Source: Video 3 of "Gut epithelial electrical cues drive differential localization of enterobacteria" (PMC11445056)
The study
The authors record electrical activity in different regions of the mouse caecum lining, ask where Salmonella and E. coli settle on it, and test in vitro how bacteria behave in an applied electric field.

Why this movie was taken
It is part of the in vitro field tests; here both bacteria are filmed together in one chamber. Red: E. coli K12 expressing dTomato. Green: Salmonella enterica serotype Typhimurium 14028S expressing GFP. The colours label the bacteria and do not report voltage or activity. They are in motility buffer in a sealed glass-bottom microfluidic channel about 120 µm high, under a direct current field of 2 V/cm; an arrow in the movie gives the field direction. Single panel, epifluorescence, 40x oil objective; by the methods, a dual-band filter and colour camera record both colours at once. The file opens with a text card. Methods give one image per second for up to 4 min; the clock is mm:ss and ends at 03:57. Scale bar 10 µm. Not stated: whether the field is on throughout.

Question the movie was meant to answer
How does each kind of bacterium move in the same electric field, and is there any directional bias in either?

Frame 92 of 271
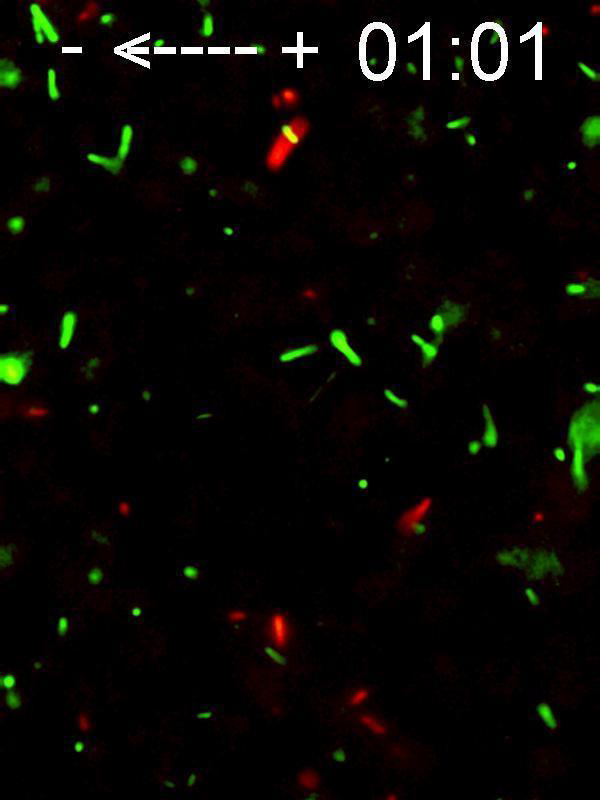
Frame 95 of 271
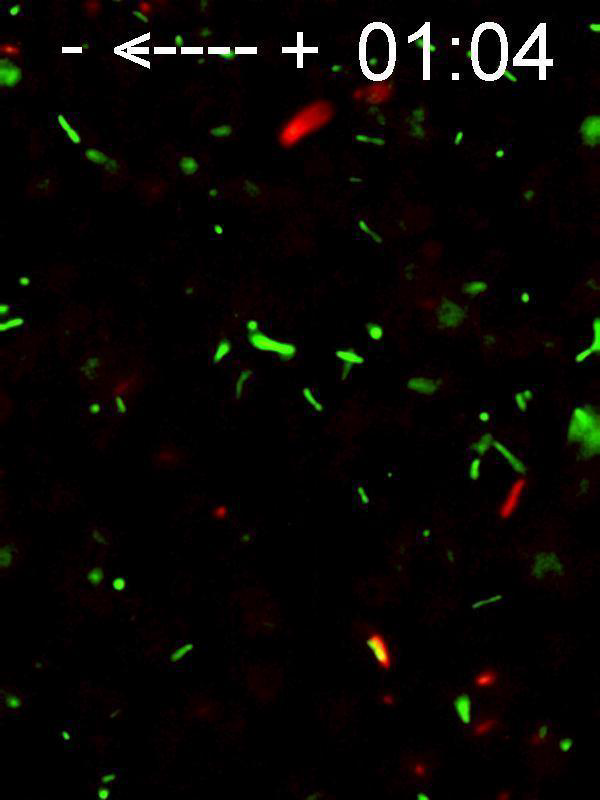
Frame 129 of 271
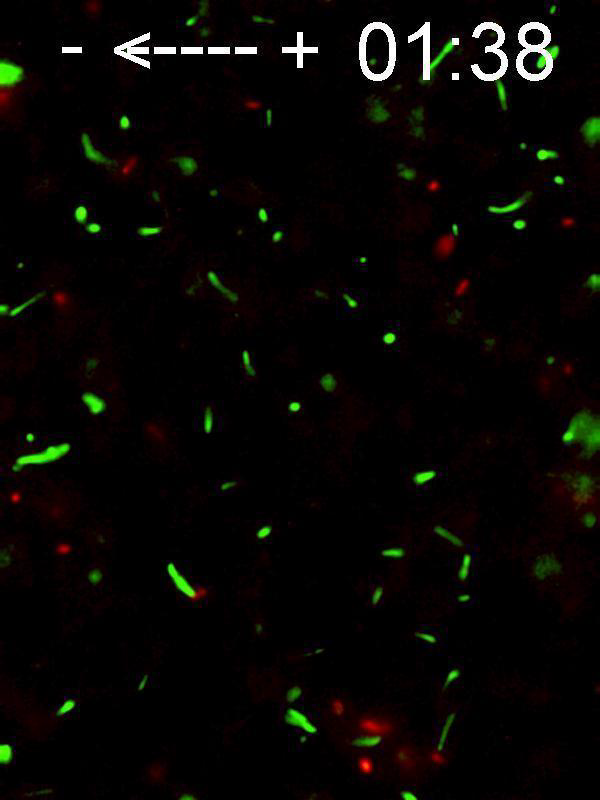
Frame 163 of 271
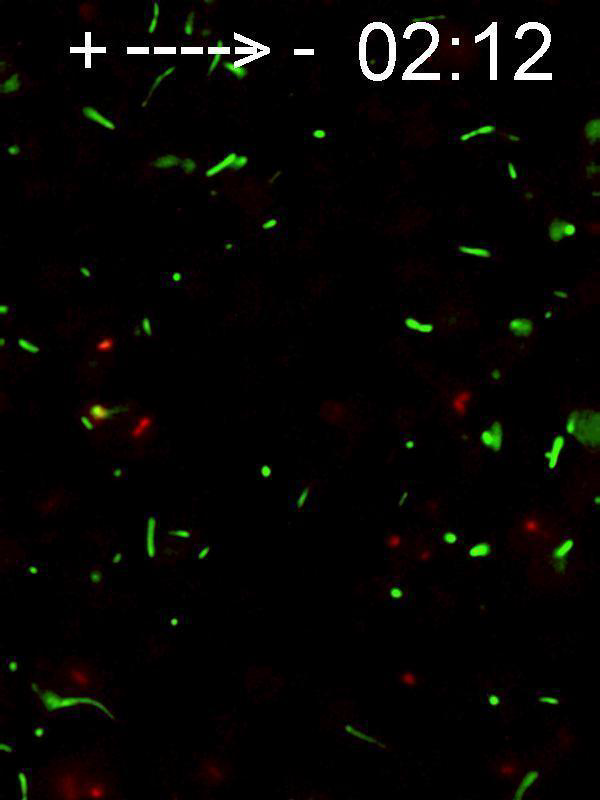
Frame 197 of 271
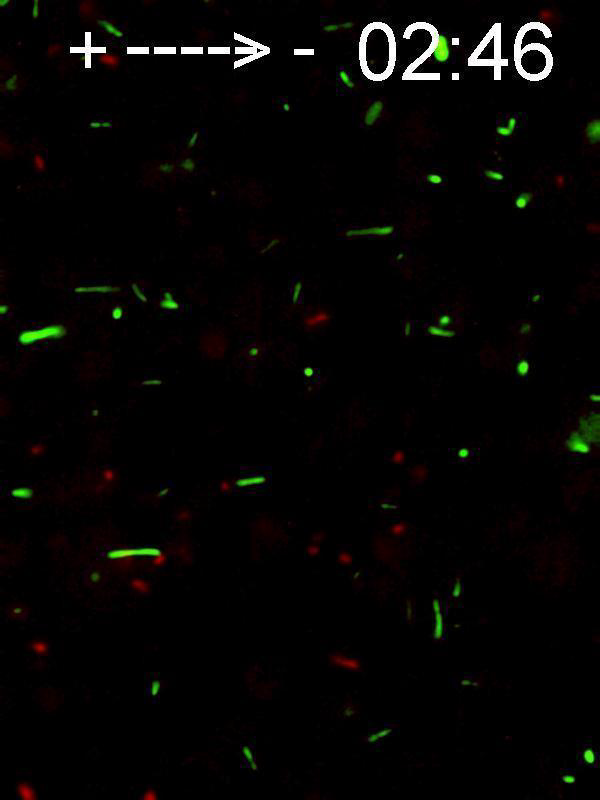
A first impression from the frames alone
A mostly non-swimming population drifts at one steady speed per species, which suggests passive transport; flagella could act as charged surfaces rather than motors. Seen: before the arrow appears and after it disappears, most cells jitter and pivot and few run. With the arrow on, free E. coli go to the anode at about 6 µm/s and Salmonella to the cathode at about 4 µm/s. They start, reverse and stop within about a second, whatever the direction of the body axis. Established: free-swimming enteric bacteria usually run at tens of µm/s along their long axis, and electrophoresis at 2 V/cm gives drift of a few µm/s. Inference: the movie looks more like electrokinetic transport than steered swimming. The difficulty is that opposite drift needs very different effective surface charges, and companion flagellin mutants reportedly do not drift. One way to reconcile these, which is a guess, is that flagellar filaments add charged surface and drag, so filament chemistry affects the drift even when the motor is stopped. Salmonella, unlike E. coli K12, can methylate flagellin lysines.

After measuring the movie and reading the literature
Tracked gut bacteria drift rather than visibly swim
In this movie most trackable Salmonella and E. coli cells only jiggle without the field, and with it they slide in opposite directions at one speed per species, Salmonella almost regardless of which way their bodies point, which looks more like passive transport than steered swimming, although the cause was not tested.

The tests that would settle the mechanism are missing: no killed, motor-paralysed or free non-flagellated cells, no depth scan, no mobilities. What follows separates what is seen from what is inferred.

Motile gut bacteria normally swim along their long axis at tens of µm/s. Field-steered swimmers should turn and run where they point. Before the field, about 80-85% of detections here belong to slow tracks with uncorrelated steps, near-linear mean squared displacement and diffusion of about 0.2-0.4 µm²/s, as for Brownian particles. At one frame per second and a 3-µm linking limit, a fast-swimming minority could be missed.

With the field on, a uniform drift is added. Unguided displacement histograms show one main narrow peak per species: E. coli to the anode at about 6 µm/s, Salmonella to the cathode at about 4. Guided tracks agree, 297 of 297, though guidance favours that result. Reversal and stop are complete within about a second; Salmonella onset was not resolved. Salmonella lying across the field (329 steps) keep 89-94% of the speed of those lying along it, where simulated axis-swimmers keep about a third. E. coli across the field are slower, but only 14 steps were measured. The single-species movies repeat the pattern.

So the observation is confirmed, and passive transport of the tracked cells is the best reading (0.75), short of proof.

Why opposite directions? A shared electroosmotic flow toward the cathode would remove the need for opposite charges: highly charged E. coli K12 outruns it, weakly charged smooth Salmonella is carried (0.55, inference). Sealing a chamber makes such flow recirculate (established). In the bead file 96% of 130 and 98% of 116 bead tracks move to the cathode, while the text calls them negative and says anode. Against this, beads move ten times slower than cells, the arrow could be mislabelled, and blur predicts speed in Video1 but not Video2. Weak axis alignment and the paper's anode-side flagella also suit active models.

The flagellin-mutant control does not decide it: about 90% of its image is frozen before the field. The idea that filaments act as charged surfaces is neither shown nor excluded.

The paper plots the speeds and small field-off tracks and interprets them as flagella-driven galvanotaxis, rejecting flow because the chamber is sealed. What remains new is the axis, timing and control analysis; the classic papers it cites were not reachable. Its tissue results were not tested.

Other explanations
1. Flagella-driven galvanotaxis (the paper's model, Fig. 5f). For: flagella lie on the anode side after heat fixation under field, 32 cells; weak axis alignment; slower cross-field E. coli. Against: cross-field Salmonella drift at 89-94% of along-field speed; drift reverses within about 1 s; no runs seen in tracks. 0.12 as the main cause in tracked cells. An untracked swimming minority is not excluded.

2. Filaments as charged, drag-bearing surfaces with stopped motors (first reader's guess). Compatible with a check and with passive transport; no movie tests it, and flagellin methylation is untested. 0.15 as what sets Salmonella's direction.

3. Electrophoresis alone, with oppositely charged species. Against: the paper says both are negative and that fixed cells of both go to the anode; beads go to the cathode in the file. 0.08. The fixed-cell statement also counts against reading 2 of the best explanation unless those cells were measured with less flow; that source was not read.

4. Stage drift, splice or field-independent flow. Excluded: the species move oppositely in the same frames while stuck cells stay put, and both reverse with polarity.

5. Flagellin mutants show that flagella are needed. Uninformative here: 0.89 (off) and 0.92 (on) of 150 windows in Video4 stay correlated above 0.7 over about 58 s, so they were immobile before the field. Stuck objects in Video2 do not move with the field either.

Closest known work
Nearest, opened: PMC11445056 (source). Same: speeds, opposite directions, slow random field-off motion. New here: axis-independence of Salmonella drift, Brownian statistics, response time, bead direction in the file, immobility of the mutant control.

PMC6189992 (opened at search passages). Same: E. coli under DC current in a microfluidic device, with a mention of electro-osmotic forces. Differs: deionised water, motility inhibition, no opposite drift of two species.

PMC6289104 (abstract only): electroosmosis against electrophoresis, simulated droplets.

PMC6456179 (abstract only): macrophage galvanotaxis in a Salmonella-generated field.

The source paper's refs 27 and 28 on galvanotaxis direction were not found in a targeted search and not read; they may already treat passive transport.

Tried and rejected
Stage drift or splice: rejected.

Speed against length, brightness, height in the field or time: no consistent relation; one of 16 tests reached p=0.013 (Salmonella speed rising with time in the second polarity, rho 0.27).

Free flagellin mutants: no drift resolved (global shift 0.001 ± 0.007 px/s), uninformative because they are immobile and no positive control for rare free cells was run.

Modal readout for Video2 failed because stuck objects dominate; replaced by histograms and guided tracks. PIV crashed.

My first draft overstated two results: "no 3-s segment above 3 µm/s" and "every track in its direction" are partly built in by the linking rule. Both are now qualified and the probabilities lowered.

